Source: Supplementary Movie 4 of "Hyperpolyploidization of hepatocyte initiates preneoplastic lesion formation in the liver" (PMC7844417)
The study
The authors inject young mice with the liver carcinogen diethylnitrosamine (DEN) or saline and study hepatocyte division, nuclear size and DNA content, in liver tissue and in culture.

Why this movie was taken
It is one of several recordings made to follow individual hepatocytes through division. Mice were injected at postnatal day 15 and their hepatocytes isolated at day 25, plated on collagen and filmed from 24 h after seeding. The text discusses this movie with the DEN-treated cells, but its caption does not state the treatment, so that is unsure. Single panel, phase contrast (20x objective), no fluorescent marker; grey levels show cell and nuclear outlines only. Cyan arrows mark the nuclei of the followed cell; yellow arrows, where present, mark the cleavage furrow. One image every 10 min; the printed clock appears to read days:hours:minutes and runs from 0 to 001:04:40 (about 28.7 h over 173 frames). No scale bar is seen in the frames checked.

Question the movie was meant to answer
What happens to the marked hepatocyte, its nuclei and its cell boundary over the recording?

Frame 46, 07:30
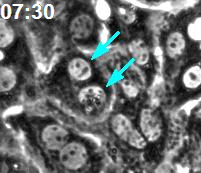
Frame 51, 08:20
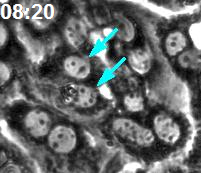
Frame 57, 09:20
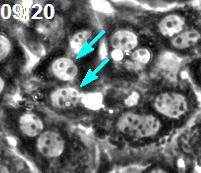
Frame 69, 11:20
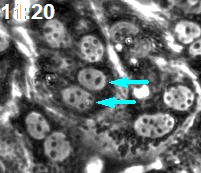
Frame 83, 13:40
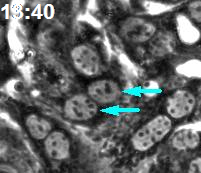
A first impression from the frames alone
A small nucleus from a three-way division seems to turn into a long-lived, vacuole-like bright body with one dark spot. Seen: three bodies re-form by 07:00. The smallest turns bright and smooth by 08:10, shrinks by about 40% after 08:50, becomes a crescent, then a round uniform body with one dark spot at its edge from about 13:00, and persists to the end. Known: micronuclei often have defective envelopes and can rupture. Inference: it may be a failed nucleus that loses chromatin or is enclosed in a swollen autophagic or envelope-derived compartment, with the spot as a remnant. A vacuole displacing or covering it would look alike.

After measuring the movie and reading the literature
Small third nucleus brightens, notches, regains size
In one liver cell, a division ended in three unequal nuclei, and the smallest became brighter and notched, then regained its size; without a DNA stain the film cannot prove what it is, but a surviving small nucleus fits better than an empty vacuole.

What cannot be tested comes first. The film is unlabelled phase contrast, so DNA content, envelope integrity and nucleolar identity are unknown, and everything below rests on one body from one division.

In the neighbour below the marked hepatocyte, two nuclei enter mitosis together, the chromosomes form a Y-shaped mass and three bodies re-form, one much smaller. No boundary is evident between them, so they probably share one cell (inference). The small body begins grey and textured with dark spots, in step with its sisters.

The reader's sequence is largely real. The body brightens, and between frames 54 and 56 its area falls from 226 to 130 pixels; a second method gives a fall of 33-38%. It becomes a bright notched crescent and later a round body with one dark spot. No whole-frame focus jump or splice explains the step, though a local tilt could.

The shrinkage is not lasting: area is 203-224 pixels by frames 91-94 and stays in that range or above in most later frames, including unsaturated ones. Brightness falls back too: contrast relative to one sister goes from 1.1-1.3 up to 2.2, then to 1.3 at frames 120-130, but it ends at 1.8-1.9. A dark spot was found in the upper-left quadrant in 28 of 33 frames. I read this as a small nucleus keeping a nucleolus while temporarily indented or tilted; that reading is inference, at about 60%.

Several measurements go against it. At frames 98-106 the body is smoother and brighter than its sisters and near the three fluid controls. Two ordinary bright nuclei match its upper-quartile brightness but are less saturated and much more textured. The arrow covers it at frames 69-90, and it is out of view from about 136 to 157, so its presence at the end is a re-identification. A vacuole swap, or rupture with recovery, is not excluded.

The passages and figures examined in the source paper (Figs 1, 2, 6, Supplementary Fig. 6) do not show this event; they count micronuclei in fixed DEN-treated cultures. Figs 3 and 5 were not opened. The nearest opened study, live HeLa cells, found most micronuclei persist. Multipolar division of polyploid hepatocytes is established. In 0 of 5 other movies, by sampled frames, was a matching event noticed. What remains new is one example of a temporary bright notched stage, cause unknown. Conversion to a vacuole-like remnant is not supported.

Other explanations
1. A fluid vacuole or droplet covers or replaces the nucleus, about 17%. For: near-fluid saturation and smoothness at 98-106; droplets common nearby and in other movies; arrow cover leaves room for a swap. Against: continuous position; no second small nucleus seen beside it; spot mostly on one side; unsaturated and textured at 110-130.

2. Envelope failure with chromatin loss or a swollen remnant (the reader's idea), about 15%. For: abrupt area fall with brightening and smoothing. Against: area recovers and brightness dips back. Chromatin cannot be seen, so it is untested, not excluded.

3. Autophagic compartment with a remnant, about 4%. No specific pixel evidence; untested.

4. Artefact of focus, clipping or arrow for the whole effect, about 4%. No whole-frame focus jump; clipping hides true peak brightness.

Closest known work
Nearest opened: PMC7502055 (passages), live HeLa H2B-GFP: most micronuclei persist, 10-20% reincorporate, degradation rare or never. Same: persistence. Differs: HeLa, etoposide, DNA marker. Left as new: one unlabelled hepatocyte example with a temporary bright notched stage; its cause is untested.
PMC7844417 (source, opened): micronuclei in fixed DEN hepatocytes; no live fate in passages and figures seen.
PMC7843634 (opened, passages): multipolar mitosis of polyploid hepatocytes; no fate of a small third nucleus in passages read.
PMC8080619 (opened, passages): micronuclear rupture review; rupture described as frequent and usually irreversible.
Abstracts only: PMC3192148, PMC8605325, PMC11599563 and PMC6679011.

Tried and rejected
Fixed-threshold tracking lost the body under the arrow and at contact with its sister; half-maximum rays at hand-checked centres were used for the full course. Automatic sister tracking jumped between nuclei; hand-placed discs replaced it. The spot-angle search can pick cytoplasm at the edge, so 28 of 33 is only supportive. Two controls missed their targets (fluid at frame 60, droplet at 62) and were dropped, leaving three. 'Permanent shrinkage' was rejected by measurement; 'from 13:00' by the arrow overlay. The claim that ordinary nuclei fully match its brightness was narrowed.

